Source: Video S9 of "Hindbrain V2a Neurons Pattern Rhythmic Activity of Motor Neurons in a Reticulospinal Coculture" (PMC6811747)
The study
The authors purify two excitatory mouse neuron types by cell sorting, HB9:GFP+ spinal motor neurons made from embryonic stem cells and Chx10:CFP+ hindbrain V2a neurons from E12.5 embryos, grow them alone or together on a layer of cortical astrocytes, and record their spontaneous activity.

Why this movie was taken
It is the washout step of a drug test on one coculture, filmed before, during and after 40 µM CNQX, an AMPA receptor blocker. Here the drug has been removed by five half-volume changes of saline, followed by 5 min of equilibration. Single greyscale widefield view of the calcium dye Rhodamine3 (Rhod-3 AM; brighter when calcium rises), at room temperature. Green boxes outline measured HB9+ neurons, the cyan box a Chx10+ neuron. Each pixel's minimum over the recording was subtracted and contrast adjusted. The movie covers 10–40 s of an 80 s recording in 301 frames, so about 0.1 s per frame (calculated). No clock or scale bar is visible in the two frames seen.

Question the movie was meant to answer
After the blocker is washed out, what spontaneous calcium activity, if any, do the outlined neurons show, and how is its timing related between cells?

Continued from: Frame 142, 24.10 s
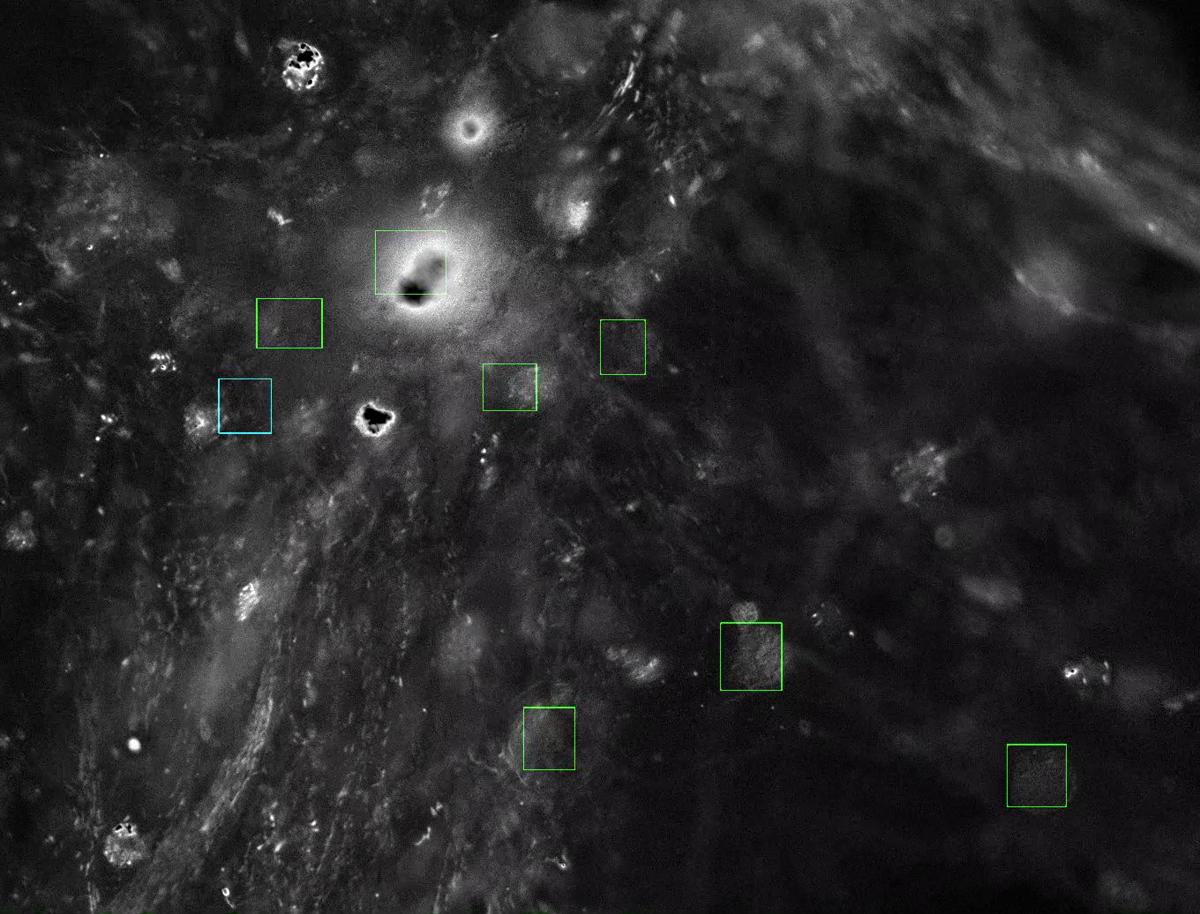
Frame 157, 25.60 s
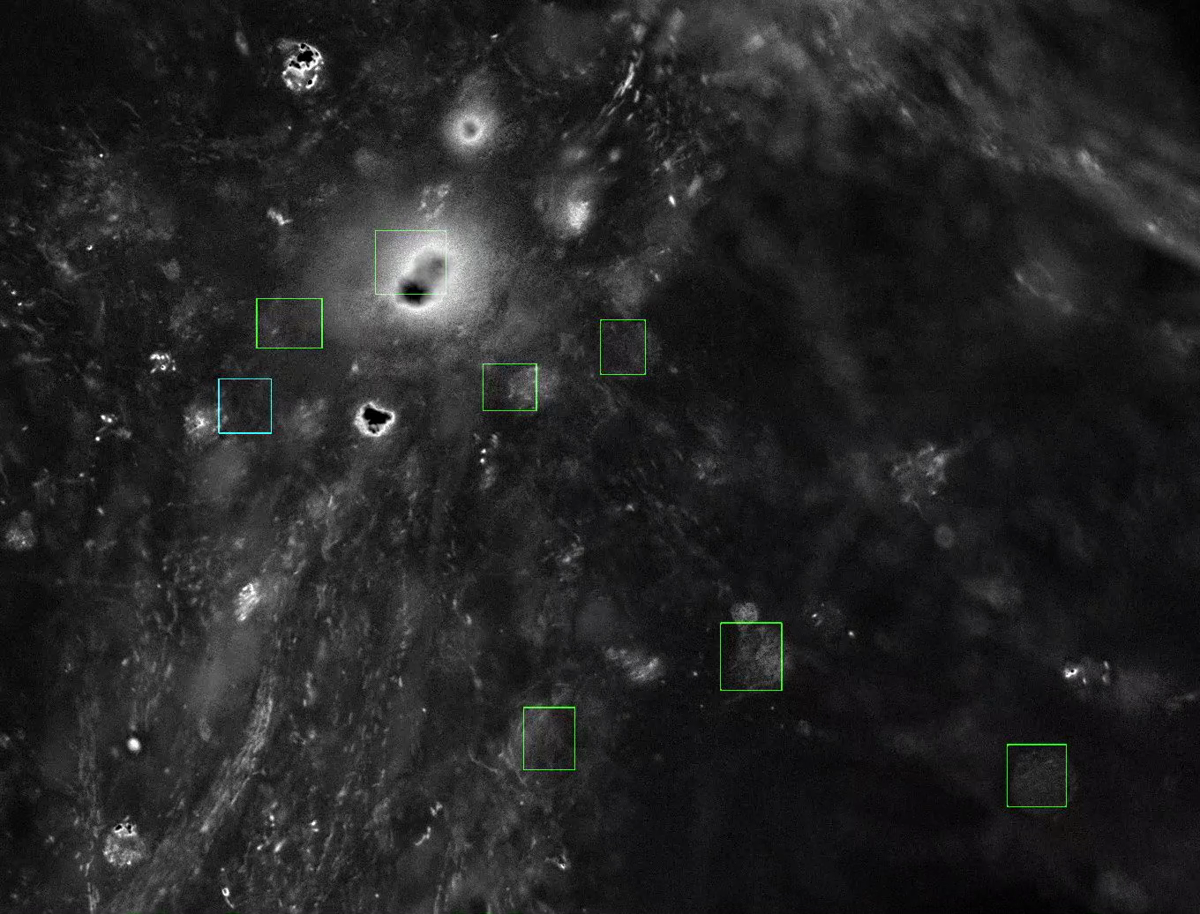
The burst peaks and winds down in the measured neurons. Rhod-3 in the eight boxes is highest at 24.3–24.8 s; the five HB9+ boxes farthest from the Chx10+ neuron fall to half by 25.0–25.4 s, in step with the sparse-side processes and the patch beyond the Chx10+ neuron. A fast, near-simultaneous rise with decay over about a second repeats the first burst and fits pumps and exchangers removing spike-driven calcium.

The uppermost HB9+ neuron, the HB9+ neuron nearest the Chx10+ neuron and the Chx10+ neuron itself are still well above rest at 25.6 s. Their surroundings explain much of this: the glow around the uppermost HB9+ neuron spreads toward the neighbouring HB9+ neuron, and the patch below the Chx10+ neuron keeps brightening until about 25.5 s while neurites fade. That patch was already rising about a second before the burst and takes more than 2 s to peak, so it is probably an astrocyte. The burst may have added to its rise, through transmitter spilling from active terminals, but did not start it.

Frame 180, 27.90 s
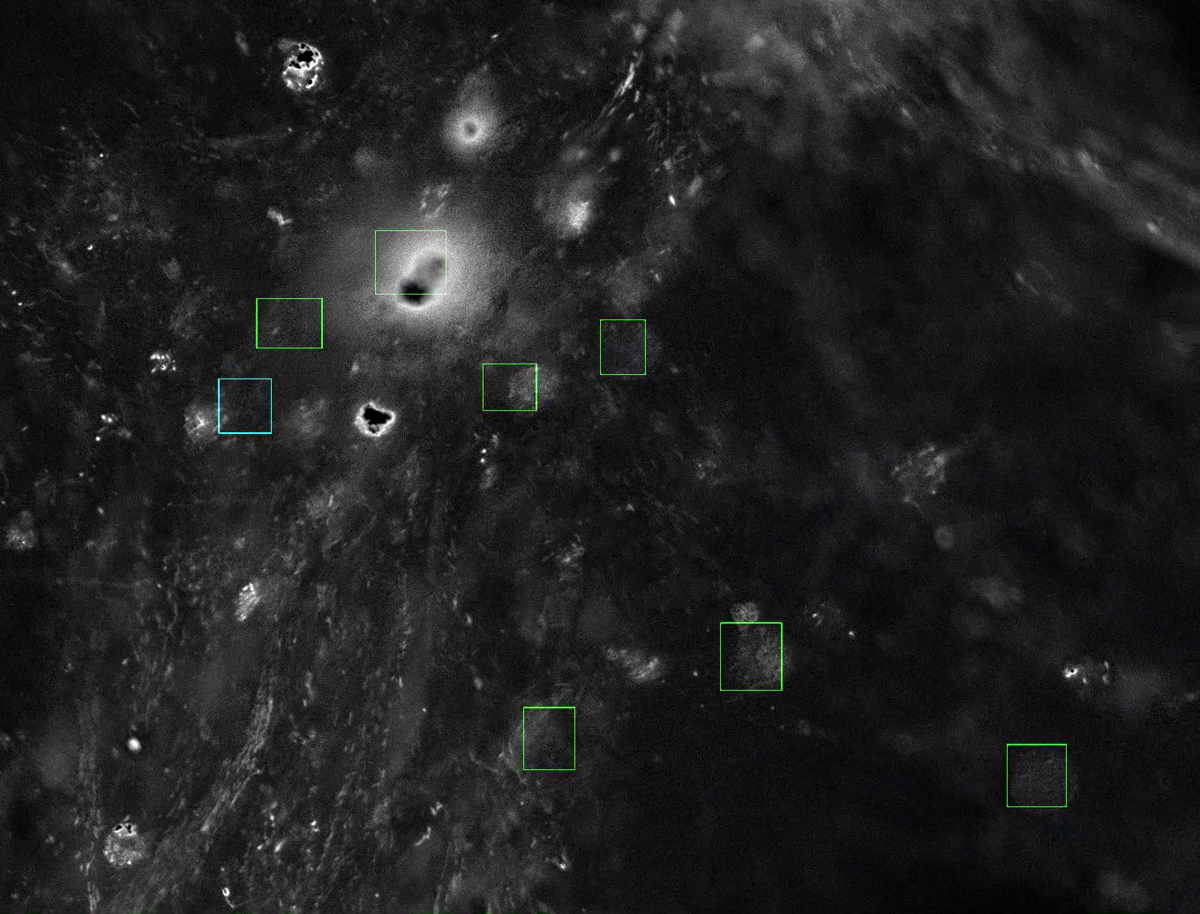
The network settles back toward rest after the burst near 23.8 s, and no further burst follows in these 2.3 s. None of the seven HB9+ somata or the Chx10+ soma shows a new transient; all drift down, the Chx10+ neuron most slowly, holding a shoulder until about 27 s and losing half its rise only by the end.

The slow return around the Chx10+ neuron matches its neighbours. The rounded patch below it falls to half at about 27.4 s, and the patch beside the nearest HB9+ neuron has lost less than half by 27.9 s. Rises and falls of about 2 s each suit store release and re-uptake in astrocytes, and their out-of-focus light probably stretches the decay seen in the nearby boxes; longer firing by these neurons cannot be excluded. The diffuse signal along the fibre bundle also fades slowly, while the sparse-side processes are already dim. Calcium is thus cleared quickest in neurites and slowest in the presumed glia.

On the outer side of the fibre bundle, a large out-of-focus body brightens gradually through the interval, the next slow event in the glial layer.

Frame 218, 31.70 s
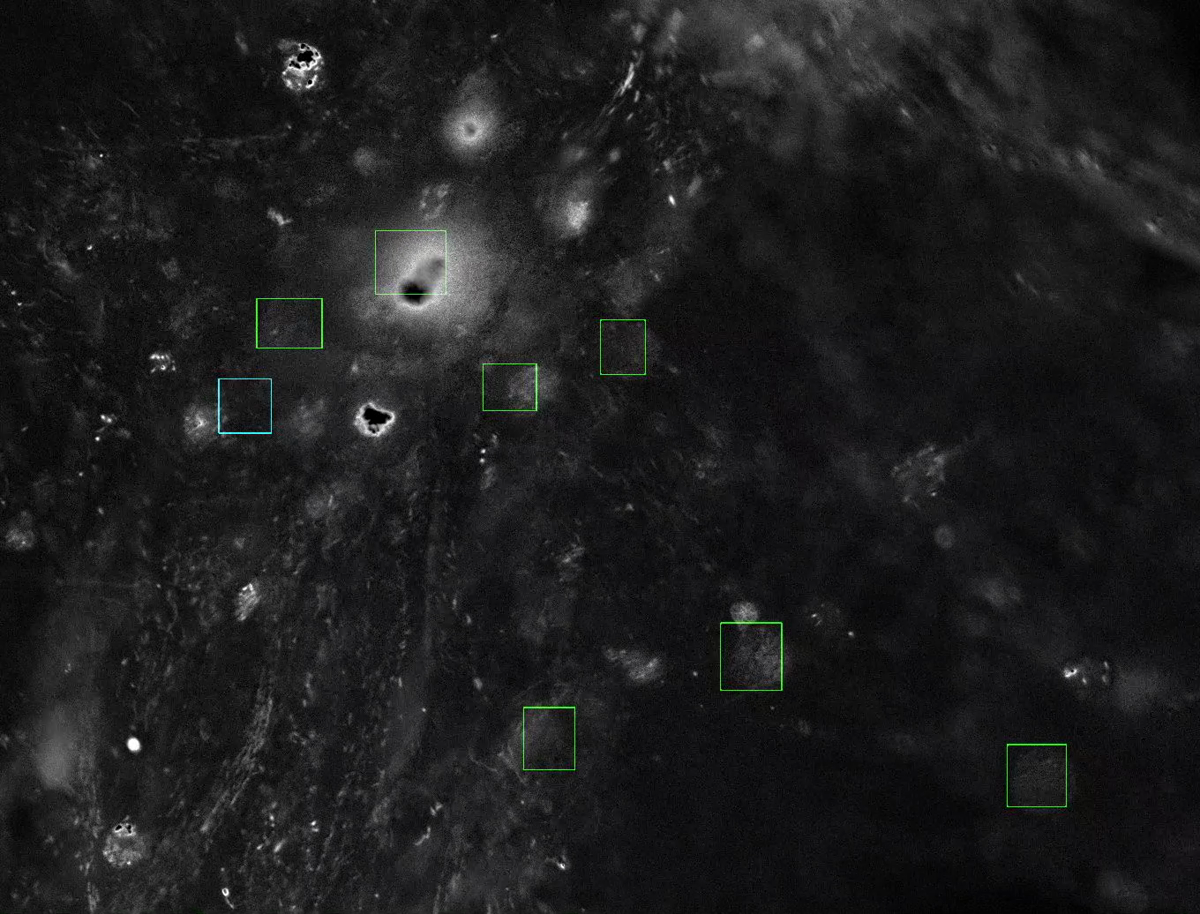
Slow, probably glial calcium signalling takes over again as the neurons rest between bursts. On the outer side of the fibre bundle, away from the HB9+ neurons, the large out-of-focus body keeps brightening, continuing a climb that began around the burst near 24 s and is not over at 31.7 s. Its soft outline and rise over many seconds suit store release in an astrocyte beneath the neurons.

The small round profile beside it does something else: after a quiet spell it steps up near 29.9, 30.2 and 31.0 s, each within about 0.2 s. These jumps are independent of both the slow glial rise and the shared bursts, so it is probably a single small neuron or varicosity firing on its own rather than part of the wave.

Elsewhere on the dense side, diffuse signal keeps fading, leaving a faint lengthwise band beside the bundle, probably a glial process or neurite fascicle that is slower to clear calcium.

None of the seven HB9+ somata or the Chx10+ soma shows a shared transient. Almost 8 s after the last burst this silence is expected, since the two bursts so far came about 12 s apart.

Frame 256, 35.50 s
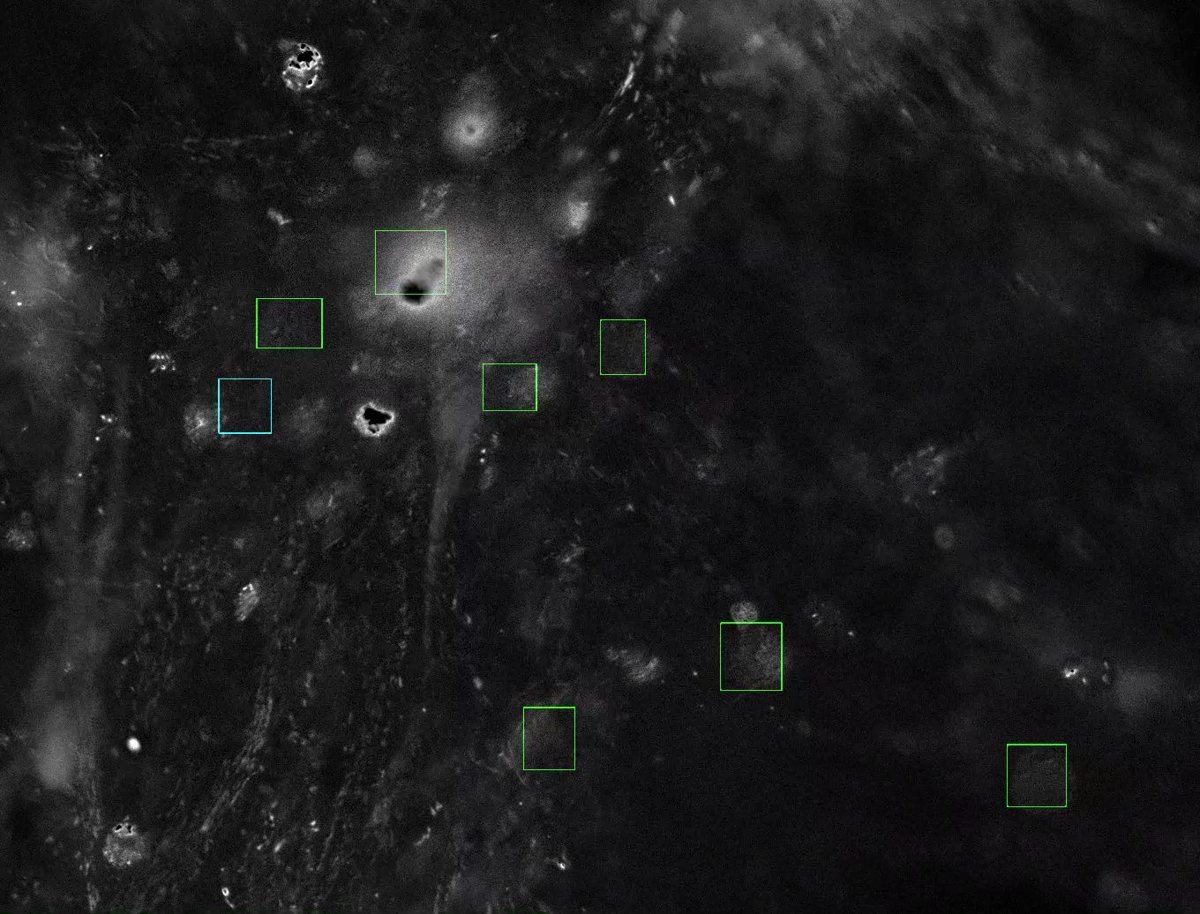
Slow, probably glial calcium signalling spreads along elongated processes, while the measured neurons stay at rest. On the outer side of the fibre bundle, the large body that has been brightening since about 24 s stays bright, and signal extends from it along bands running past the Chx10+ neuron. By 33.6 s a broad patch has emerged at their far end, and patch and bands strengthen through 35.5 s. This fits a calcium wave passing along or between astrocytes through store release, perhaps aided by gap junctions, but the far patch brightens slightly before the middle of the bands, so it may have started independently.

Near the dark-centred body, a tapered process brightens from about 33.5 s, broad end first, then along its narrowing shaft. Its broad end lies where a patch lit up near 22.8 s, so the same cell is probably active again. It lies close to the faint band noted at 31.70 s, favouring a glial process there over a neurite fascicle.

None of the seven HB9+ somata or the Chx10+ soma shows a transient, so this neighbouring activity has not visibly recruited them.

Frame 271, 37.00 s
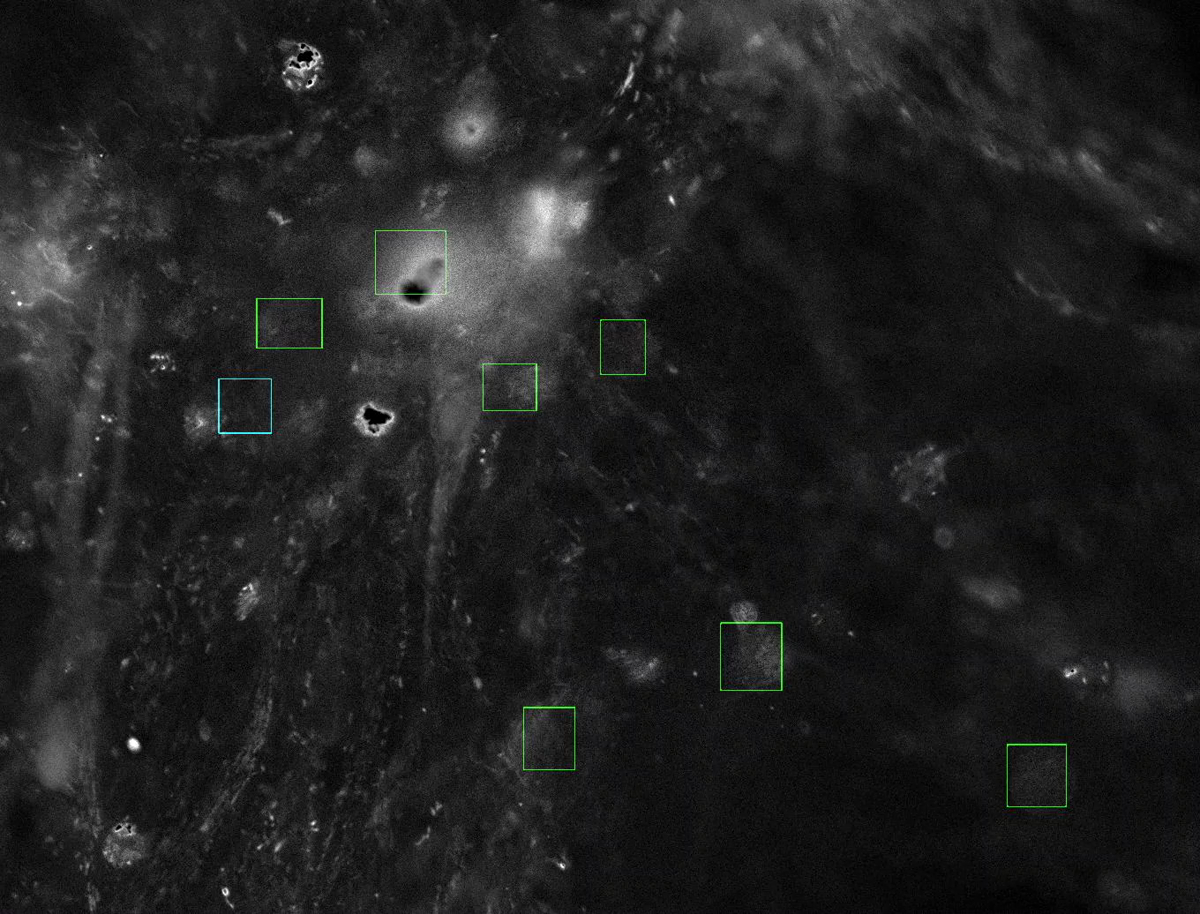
Two processes overlap here: a probably glial calcium wave, then the third shared burst. The glow around the uppermost HB9+ neuron, which began to widen from about 34.8 s, spreads away from the Chx10+ neuron. A compact body at its leading edge then brightens from about 35.9 s, most steeply around 36.6 s. That order and pace suggest store release passing from one astrocyte to the next, though an out-of-focus neuron is possible.

At 36.9–37.0 s Rhod-3 turns up in all seven HB9+ boxes and the Chx10+ box, together with the upper-edge tissue, the sparse-side processes and the patch beyond the Chx10+ neuron. By 37.0 s the gain is about 20% at the HB9+ neuron nearest the Chx10+ neuron, about 10% at the Chx10+ neuron and the HB9+ neuron at the sparse edge, and just emerging in the weakest cells. These sites also rose near 11.8 and 23.8 s, and the rise is again too fast for a glial wave, so spikes have probably crossed the network once more. The onsets lie about 12 and 13 s apart, consistent with recurrent bursting. Glial activity came first on this occasion, but that order alone does not show that it triggered the neurons.

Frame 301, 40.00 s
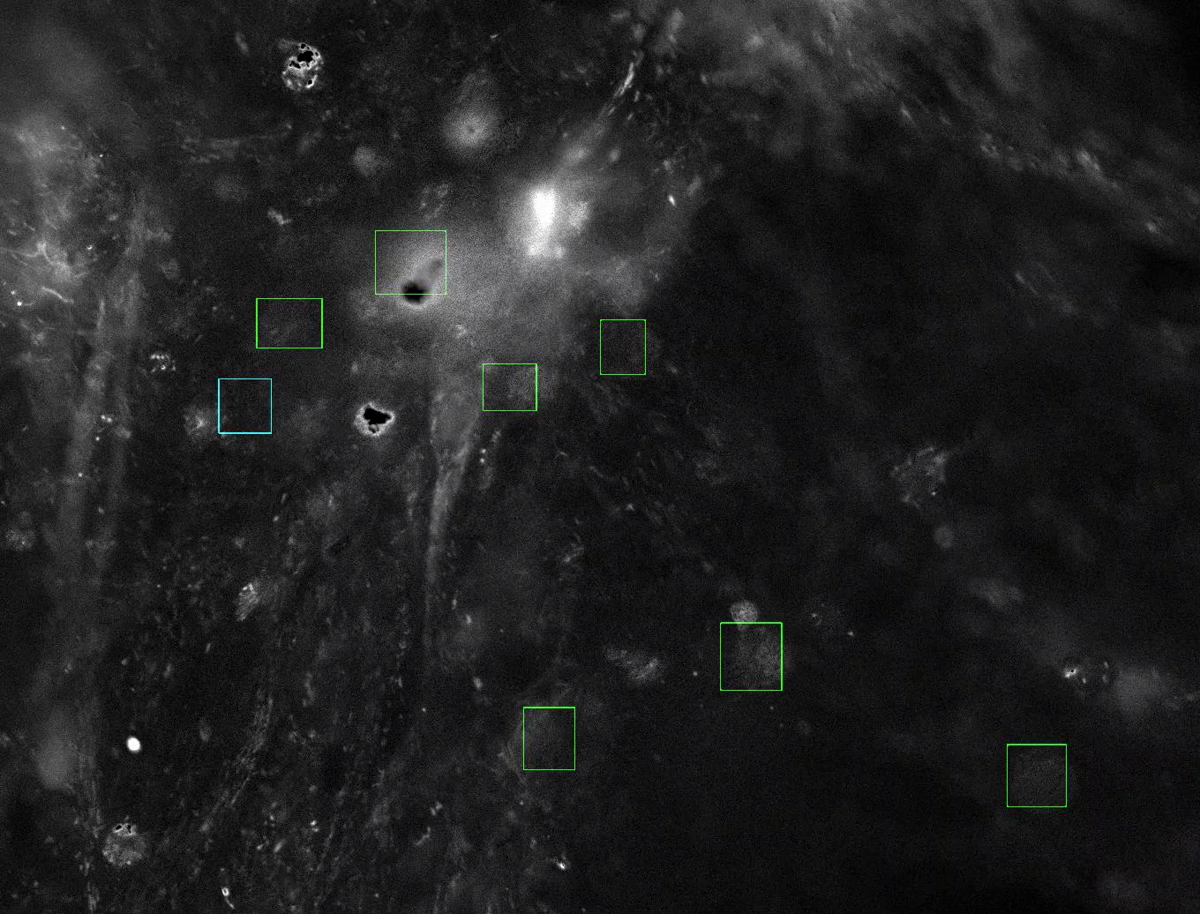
The third shared burst peaks in the measured neurons and decays, while the glial wave continues independently. All seven HB9+ boxes and the Chx10+ box pass half their rise at 37.1–37.2 s and peak at 37.5–37.8 s, gaining from about 9% at the isolated sparse-side HB9+ neuron to about 45% at the one nearest the Chx10+ neuron and the one beside the dark-centred body; the Chx10+ neuron gains about a quarter. Most lose half the rise between 38.2 and 39 s, together with the sparse-side processes and a thin process below the Chx10+ neuron. Half-rise times again agree within about 0.1 s, so the cells are synchronous at this frame rate and neither type leads.

Near the uppermost HB9+ neuron, the compact body keeps brightening to about 38.5 s and then levels, as signal fans outward along strands toward the upper edge and around the neighbouring HB9+ box. That slow advance fits astrocytic store release and keeps the two nearest HB9+ boxes from returning to rest, so their late signal should not be read as prolonged firing.

After washout the outlined neurons thus burst together three times, about 12 and 13 s apart, as expected if glutamate transmission through AMPA receptors has recovered.

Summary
HB9+ motor neurons and Chx10+ V2a neurons excite one another through glutamate. Spikes admit calcium, which brightens Rhod-3 quickly and is then cleared over seconds. Astrocytes beneath them can also signal, more slowly, by releasing stored calcium.

After washout, two patterns appeared. Shared neuronal bursts began near 11.7, 23.8 and 36.9 s. In each, all seven HB9+ boxes, the Chx10+ box, the sparse-side processes, the upper-edge tissue and the patch beyond the Chx10+ neuron rose within a few tenths of a second and mostly fell to half over one to two seconds.

On a separate, slower schedule, probably glial signals rose and spread over seconds: in the sparse-side body and its arm (10–26 s), along and beside the fibre bundle (15–30 s, then its outer side from about 24 s to the end), around the uppermost HB9+ and Chx10+ neurons (22–30 s), and around the uppermost HB9+ neuron again (from about 34.8 s).

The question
The movie answers this: the outlined neurons fire synchronous bursts, three in 30 s, about 12 and 13 s apart. It is best seen in box-averaged signal at 11.7–12.5, 23.8–24.8 and 36.9–37.8 s, since the rises are small on a bright background. Gains ranged from 6–9% in the isolated sparse-side HB9+ neuron to 45–60% in the HB9+ neuron nearest the Chx10+ neuron; the Chx10+ neuron gained 24–34%. Half-rise times spread by less than 0.1 s in the first burst and 0.1–0.2 s in the next two. At 0.1 s per frame no HB9+ or Chx10+ cell leads consistently.

The companion recordings fit a reversible AMPA block. Before the drug, outlined HB9+ and Chx10+ cells rose together four times in 40 s, roughly every 10 s. In CNQX no shared rise occurred in 30 s, although one HB9+ neuron gave small, irregular transients of 2–5%. In other spinal cultures CNQX also abolishes bursting (PMC5308898) and leaves asynchronous intrinsic firing (PMC7198714).

Three limits remain. The recordings show different fields, so recovery is shown for the network, not for the same cells. Widefield haze inflates some boxes: neurites around the Chx10+ neuron and two HB9+ neurons brighten more than the boxes themselves, whereas three HB9+ neurons clearly exceed their surroundings. And calcium imaging does not measure AMPA currents directly.

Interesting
1. The bursts recur at near-regular intervals, slightly longer than before the drug. Recovery from synaptic depression or from slow spike-driven adaptation could set the interval, and residual CNQX or bleaching could contribute to the difference. Confidence is high in the recurrence and low in the cause. Longer recordings with a CNQX dose series and patch recording would test it.

2. Slow, probably astrocytic signals begin near the uppermost HB9+ neuron 1–2 s before the second and third bursts, and the broad end of a nearby tapered process lights up before both (near 22.8 and 33.5 s). They might nudge the network, or the order may be chance. Confidence is moderate that they are glial and low that they affect neurons. An astrocyte-targeted indicator, TTX and store depletion would separate the possibilities.

3. A small round profile beside the fibre bundle jumps in brightness repeatedly (near 10.6, 15.2, 16.2, 16.9, 18.9 and 29.9–31 s) without the network. It could be one intrinsically active neuron or varicosity not recruited by the bursts. Confidence is low, because it soon nears the display maximum and its identity is unknown. Patch recording or a neuronal marker would settle it.

